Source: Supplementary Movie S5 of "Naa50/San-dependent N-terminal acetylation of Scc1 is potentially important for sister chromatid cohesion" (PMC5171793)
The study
The authors use Drosophila genetics, cultured Drosophila S2 cells and biochemistry to ask what Naa50/San does in dividing cells. In S2 cells they remove proteins with double-stranded RNA (RNAi) and film the living cells.

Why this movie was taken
It is the control for a matching film of San-depleted cells. The S2 cells were filmed 96 h after control RNAi (dsRNA against GFP is the stated control). They stably express GFP-α-tubulin (microtubules, green) and CID-mCherry (a kinetochore/centromere marker, red). There are three panels side by side; judging from the frames, left is tubulin in grey, middle is CID in grey, and right is the merge. Images are maximum projections of z-sections 0.8 µm apart (5 sections), one every 30 s. The printed clock (apparently h:min:s) runs from 00:00:00 to 04:00:00, which fits 481 frames, although the methods state 2 h of imaging. No scale bar is visible in the two frames checked.

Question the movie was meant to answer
How do microtubules and kinetochores behave over time in a control-treated cell?

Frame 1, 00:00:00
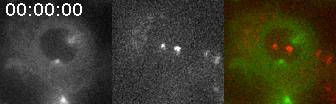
This is a cultured Drosophila S2 cell preparing to divide, in a culture given control RNAi, so San/Naa50 should be intact. GFP-α-tubulin reports microtubules and free tubulin. CID-mCherry marks the centromeres, because CID is the fly CENP-A, the histone H3 variant on which kinetochores are built.

In a normal division, centrosomes organise a bipolar spindle, kinetochores attach to its microtubules, and cohesin holds sister chromatids together until all are attached and the checkpoint releases anaphase. In other work, loss of San weakens sister cohesion, so this film sets the normal standard for alignment, timing and segregation.

The cell is probably in late G2 or early prophase. Its nuclear envelope still appears to be a working barrier, since tubulin fills the cytoplasm but is excluded from the round nucleus. Two tubulin foci sit apart on the nuclear rim, one compact and one more diffuse; these are probably separating centrosomes with young asters. Fly interphase centrosomes nucleate few microtubules, which favours approaching mitosis, though no centrosome marker confirms this. The centromeres lie inside the nucleus in two main CID clusters, too few for individual chromosomes, as expected when centromeres group together before mitosis. No spindle has formed. The fainter CID spots outside this nucleus probably belong to a neighbouring cell.

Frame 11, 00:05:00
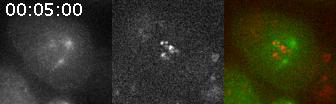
The cell has entered prometaphase: its nuclear envelope stopped excluding tubulin between 2:30 and 3:00. At first GFP-α-tubulin in the nucleus was about 0.7 times as bright as in the cytoplasm. The dark nucleus was still outlined at 2:30, the two were level at 3:00, and by 3:30 the nuclear space was already about 1.5 times brighter than the cytoplasm, reaching about 1.75 times at 4:00. Mixing alone would only equalise the two, so tubulin is probably being retained there. In other S2 cells, a mostly continuous, fenestrated envelope still surrounds the chromosomes in early prometaphase [PMC6003134], which could help to confine it and favour spindle assembly; binding or early microtubule growth around chromatin could add to the signal.

By 5:00 microtubules have gathered into two bright foci beside the chromosomes, probably the centrosomes, supporting the earlier reading. Their fading around 1:30 may reflect movement out of the imaged depth. A fainter tubulin patch near the centromeres could be microtubules growing around chromosomes or an extra pole, which S2 cells often have.

The centromere clusters began loosening before the envelope opened and are now at least five CID spots, probably as condensing chromosomes separate and microtubules start pulling on them. They are not aligned, and no clear bipolar spindle has formed.

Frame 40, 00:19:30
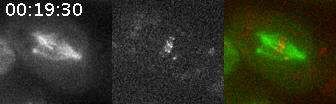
The cell is turning a three-poled microtubule array into a nearly bipolar spindle and gathering its chromosomes at the middle, about 16 minutes after the nuclear envelope became permeable. By 7:30 GFP-α-tubulin marks three foci, so the earlier faint patch was probably a real pole; it appears to become one of the two main poles, while one of the brighter early foci becomes the minor third. If the two early foci are the cell's centrosomes, the new main pole may have formed around chromosomes without one; an extra centrosome is the alternative.

By 12:00 the main poles have moved apart, and CID spots sit in two groups, one between them and one beside the third pole. These groups merge by 17:00. From 17:30 the minor pole swings toward one main pole, leaving that end forked, as the microtubule bundles strengthen. In other S2 work, the kinesin-14 Ncd helps cluster extra poles, possibly the process here.

Most centromeres now form a band across the spindle, near metaphase alignment, but alignment is not complete. At 18:00–18:30 a CID spot lies close to the minor pole; by 19:30 the only outlying spot is at the plate's far side on the same bundle, toward the opposite pole. A chromosome may be sliding along the bundle, although two chromosomes passing through focus could look similar. No sister separation is evident, consistent with intact cohesion.

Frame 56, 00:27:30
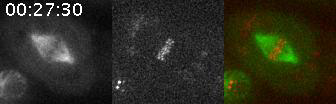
The cell has reached metaphase, about 24 minutes after its nuclear envelope became permeable. The minor pole is no longer separate by 21:00, probably having merged with its neighbouring main pole, although it could have moved behind it in the projection. If so, each spindle end now contains one of the two foci seen before envelope opening, as in a normal two-centrosome spindle. The outlying CID spot appears as a close pair at 20:00–20:30 and joins the end of the plate by 21:00, suggesting that its chromosome gained attachments to both poles once the spindle became bipolar.

The plate then tightens. By 25:00–27:30 the CID spots resolve into two closely spaced, parallel rows, as expected if sister kinetochores face opposite poles under tension. The rows stay together, so cohesin is probably resisting the pull; this is not yet anaphase. GFP-α-tubulin now fills two broad half-spindles with a dimmer gap at the chromosomes, probably where kinetochore fibres end.

The spindle shortens by only about 4%, close to a steady length, as expected when outward and inward forces balance. Its axis holds steady until about 25:30 and then tilts by roughly 10°, perhaps through astral microtubules pulling at the cortex. The checkpoint may be close to satisfied, but no reporter shows this.

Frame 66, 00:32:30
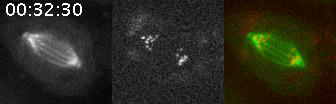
The cell has entered anaphase, about 27 minutes after its nuclear envelope became permeable. Its paired CID rows are still close at 29:00, start to widen by 30:00 and are clearly apart by 31:00. The checkpoint has therefore probably been satisfied: APC/C-driven destruction of securin would free separase to cut cohesin, although neither is labelled here.

Separation then speeds up, and by 32:30 the sister centromeres lie near opposite poles. The centromere-to-pole distance shrinks, which is anaphase A; in other S2 work, kinetochore fibres lose tubulin at both kinetochore and pole ends. The poles also move apart by roughly a quarter, so anaphase B overlaps, probably through antiparallel microtubules sliding.

GFP-α-tubulin now reveals long bundles spanning the cleared middle, probably interpolar microtubules exposed as the chromosomes leave. The two CID groups move nearly synchronously, with no centromere visibly left between them. This fits cohesion that held until anaphase and correct attachments, including for the late-aligning chromosome. No cleavage furrow is evident yet.

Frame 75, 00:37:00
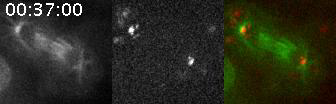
The cell has passed through late anaphase and is rebuilding its spindle into a central spindle, the array that normally helps position and complete cytokinesis. The CID groups separate fastest until about 34:00, then more slowly, ending about two-thirds farther apart than at 32:30. The centromere-to-pole distance stops shrinking by about 33:00, so anaphase A is largely finished, and later separation comes mainly from the poles, which spread by about a fifth, mostly before 35:00. Anaphase B then also seems to slow.

The thick bundles at the poles fade by 34:00, consistent with kinetochore fibres having shortened and disassembled. From 35:00 GFP-α-tubulin gathers into a dense mid-cell bundle, separated from the poles by dark zones. CID lies on the pole side of each zone, so the zones probably contain chromosome arms trailing behind their centromeres and excluding tubulin. Microtubules curve around them from the poles; these may help signal to the cortex.

In other fly cells, the kinesin-6 Pavarotti and PRC1-related Feo bundle the central spindle. CID forms one compact cluster at each pole, with no centromere visibly lagging. No clear furrow or re-formed nuclear envelope is evident yet.

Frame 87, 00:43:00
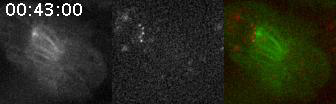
The cell is in telophase, with its central spindle organised into discrete bundles while the anaphase asters come apart. By 38:00 GFP-α-tubulin resolves into long parallel filaments at the middle, and the asters fade, the one beside the lobe first. From 41:00 the bundles converge at the end away from the visible CID group, perhaps because cortical contraction gathers them, although tilt in the projection could look similar. The array also turns.

From 42:30 a bright tubulin focus appears beside the CID row, on its midzone side. It may be that daughter's centrosome nucleating new microtubules after moving around the chromosomes: in the study's chromatin-labelled control film, the polar foci brighten after anaphase and later come to lie between the daughter nuclei. Here the move itself was not tracked, so bundle ends gathering at one point remain possible.

A rounded cytoplasmic lobe swells around one daughter from about 38:00, probably a relaxing or blebbing cortex; such bulges are common in S2 telophase [PMC6003134]. The indentation beside it could be one side of a furrow, but it fills in by 42:00–43:00, so completed ingression cannot be claimed.

One CID cluster opens from 39:00–40:00 into a row of separate centromeres, probably as kinetochore microtubules release them, and it lies closer to the midzone by 43:00. The other blurs into a faint haze by 41:00, most likely leaving the imaged depth. Nuclear envelope re-formation is not evident.

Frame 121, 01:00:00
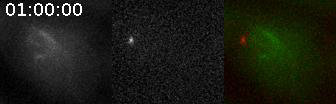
The cell is bringing its two daughter sets back toward each other as the microtubule array between them thins, nearly half an hour after anaphase began. The second daughter's centromeres are still detectable as a faint, blurred CID patch beyond the converged end of the bundles. The two CID groups lie roughly a quarter closer at 48:00 than at 40:00, though tilt could shorten the distance. In the study's chromatin-labelled control film, daughter nuclei likewise re-approach after anaphase, with a dense tubulin array between them.

The tubulin focus beside the CID row is gone by 46:00. Between 48:30 and 57:00 the many parallel bundles thin out to one strong bundle and one weaker one, which meet in a V at the end away from the visible CID group. By 1:00:00 both are faint. The central spindle is probably depolymerising as mitotic kinase activity falls, although newly grown daughter arrays may contribute and overall dimming from focus drift or bleaching certainly affects the view.

No compact midbody is seen. The lobe's outline is lost and the GFP-α-tubulin-filled cytoplasm looks broad, but this blurred light could hide a furrow, so stalled cytokinesis is only one possibility.

The separate CID spots scatter and dim. One spot in this group stands out from about 55:00, brightens sharply at 58:00 and is alone at 1:00:00, already fading. This could be centromeres clustering as a daughter nucleus re-forms, or a cluster returning to focus; the abrupt jump favours focus. No nuclear envelope is evident.

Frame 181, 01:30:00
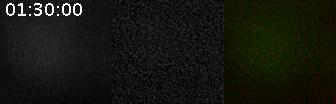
The cell's state can no longer be read, because it has probably left the imaged depth; these frames show neither microtubule disassembly nor centromere loss directly. A faint trace of the last tubulin bundle and of the CID spot remains at 1:05:00, and both are gone by 1:10:00. After that, GFP-α-tubulin is only an edgeless haze that slowly dims. In other work, CID stays stably in centromeric chromatin through division, so its disappearance within ten minutes points to defocus rather than biology. Bleaching probably adds to the slower dimming, and the cell itself may also have rounded up or moved.

The study's chromatin-labelled control film supports this: there, round daughter nuclei with tubulin around them are still visible more than an hour after anaphase began, so losing all structure is not what a normally dividing control cell does. The daughters here have probably continued toward interphase, but abscission and nuclear re-formation are not shown. The control's firm evidence therefore ends with its synchronous sister separation and central spindle assembly.

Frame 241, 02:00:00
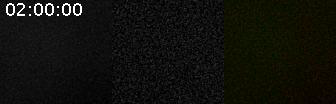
The cell shows no readable biology in this half hour: no microtubule array, centromere or cell outline returns. The leftover GFP-α-tubulin haze keeps fading, most clearly up to about 1:45:00, and is barely above background by 2:00:00, while CID stays at noise level throughout. A gradual, featureless decline like this fits out-of-focus light that is bleaching or drifting further from the imaged depth. Tubulin breakdown is an unlikely cause, because interphase cells in other work keep a large tubulin pool even after the spindle has gone. Cell death or detachment cannot be excluded, though nothing here points to either.

The daughters, if they separated, would normally be in interphase by now, with centromeres clustered in re-formed nuclei, but that is inference. Neither a second division nor the outcome of cytokinesis can be judged, so this stretch adds nothing to the control's standard for alignment, cohesion and segregation.

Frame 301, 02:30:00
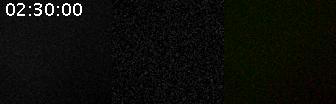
The cell shows no readable change in this half hour, and its state remains unknown. GFP-α-tubulin gives only a trace of edgeless haze, and its slight further dimming is barely larger than the flicker between frames, so it is no evidence of microtubule loss. CID-mCherry stays at noise level, with no centromere returning.

The continued absence of both markers fits a cell still outside the imaged depth, with bleaching probably adding to the loss. If the daughters had stayed in focus, they would be expected to show a cytoplasmic tubulin pool around dark nuclei containing clustered centromeres, as S2 interphase cells do in other work. Nothing of that kind appears, so neither the completion of cytokinesis nor the daughters' return to interphase can be tested, and the control's usable evidence still ends with anaphase and central spindle assembly.

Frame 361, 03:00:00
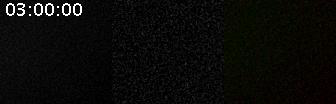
The cell again shows no readable change, and its state remains unknown. GFP-α-tubulin is down to a barely detectable, edgeless trace, with no microtubule array or cell outline, and CID-mCherry stays at noise level with no centromere returning. The trace is slightly dimmer by 3:00:00 than at 2:30:00, but that difference is close to the flicker between frames, so it says nothing about microtubule loss.

Both markers have now been missing for almost two hours. A brief focus wobble would probably have let a centromere or nucleus reappear, so a lasting shift of the cell out of the imaged depth, with bleaching on top, remains the likeliest explanation. Bleaching also means that even a daughter returning to focus might now be hard to see, so the absence of a second mitosis, re-formed nuclei or a midbody cannot be counted as a result.

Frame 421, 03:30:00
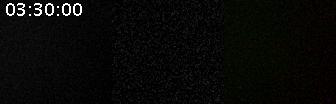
The cell shows no readable change in this half hour, so its state stays unknown. GFP-α-tubulin remains an edgeless trace that only flickers from frame to frame, with no microtubule array, cytoplasmic outline or dark nucleus, and CID-mCherry never rises above noise into a centromere spot.

Both markers have now been unreadable for well over two hours, which still fits a lasting loss of focus with bleaching on top. CID is normally held stably in centromeric chromatin and interphase cells keep a large tubulin pool, so neither absence is likely to mean that the proteins were lost, although death or detachment of the cell cannot be excluded. The daughters, if they formed, would probably be in interphase, but nothing here tests that. The control's standard for comparison with San-depleted cells therefore still rests on the first 40 minutes or so: alignment, sister cohesion held until anaphase, and near-synchronous segregation.

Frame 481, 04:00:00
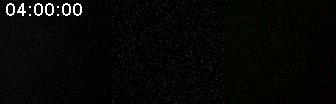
The cell shows no readable change up to the end of the film, so its final state stays unknown. GFP-α-tubulin gives no array, cytoplasmic outline or dark nucleus, and CID-mCherry forms no centromere spot; both only flicker from frame to frame. A lasting loss of focus with bleaching remains the likeliest cause, although death or detachment cannot be excluded. Completed cytokinesis, nuclear re-formation and return to interphase are therefore never shown.

What this control cell does establish comes early. It resolved an extra pole into a bipolar spindle, brought a late chromosome to the plate, and kept sister centromeres paired until anaphase about 27 minutes after its nuclear envelope became permeable. The sisters then parted almost together, with no visible laggard, and a central spindle formed. If San supports cohesion, depleted cells would be expected to differ mainly before anaphase, with sisters separating early and scattering. One cell cannot show how variable the normal timing is.

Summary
Before anaphase, the S2 cell uses dynamic microtubules to turn scattered chromosomes into aligned sister pairs. Cohesin normally holds sisters together until the checkpoint permits its cleavage; neither is labelled here. At 0:00 the nucleus excludes GFP-α-tubulin and holds clustered CID-marked centromeres. Its envelope stops excluding tubulin between 2:30 and 3:00, and by 3:30 tubulin is already enriched inside. Three poles form by 7:30; the minor one is no longer separate by 21:00, probably after merging with a main pole. An outlying centromere joins the plate over the same period. By 27:30 centromeres form two close rows across a bipolar spindle, as expected for bioriented sisters. They begin separating at about 30:00 and approach the poles by 32:30–33:00, through chromosome-to-pole movement and spindle elongation. A central spindle forms from 35:00. In telophase a tubulin focus appears briefly beside one centromere group and the two groups seem to come closer again. The central bundles have thinned by 1:00:00. Both markers' structures are lost by 1:10:00, probably through defocus plus bleaching, so cytokinesis and the daughters' fate remain unknown.

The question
The movie answers clearly for prometaphase through central spindle assembly, partly for telophase, and not at all for later stages. Microtubules progress from separate foci to a three-poled array (7:30–17:00), a bipolar spindle (27:30), then a central spindle (35:00–43:00). Kinetochores, followed by CID, gather from scattered positions, align in paired rows (25:00–27:30) and segregate nearly synchronously (30:00–34:00), with no visible laggard. Sisters show no clear separation before anaphase, consistent with intact cohesion. From about 41:00 one centromere group is only a blurred patch, the other is reduced to a single spot by 1:00:00, and frames from 1:10:00 are unreadable. One control cell gives a reference sequence, but neither typical timing nor San's role without the depleted film.

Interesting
1. Tubulin in the former nuclear space rises from about 0.7 to 1.75 times the cytoplasmic level by 4:00. Remnant membranes may confine it or chromatin may retain it. The enrichment is fairly certain; its cause is not. Image a membrane marker with an inert fluorescent protein, then disrupt the membranes by laser.

2. The outlying centromere joins the plate as the minor pole disappears, suggesting that pole merging permits biorientation. The minor pole may be a true extra pole, or a normal centrosome joining a main pole that formed without one. The timing is clear; causality is moderately likely at best, and the pole could be hidden in projection. Label centrosomes and Mad2, take deeper stacks and deplete Ncd: persistent extra poles should delay alignment and Mad2 loss.

3. Central bundles converge at one end from 41:00 and thin to a V without a visible midbody, while a tubulin focus appears beside one centromere group at 42:30. One-sided furrowing, daughter centrosomes growing new arrays between the nuclei (as the chromatin-labelled control film suggests) or stalled cytokinesis could explain this, but tilt or defocus could mimic them. Confidence is low. Image myosin II, Pavarotti, a centrosome marker and a membrane marker through the full cell depth, using low light and stable focus.

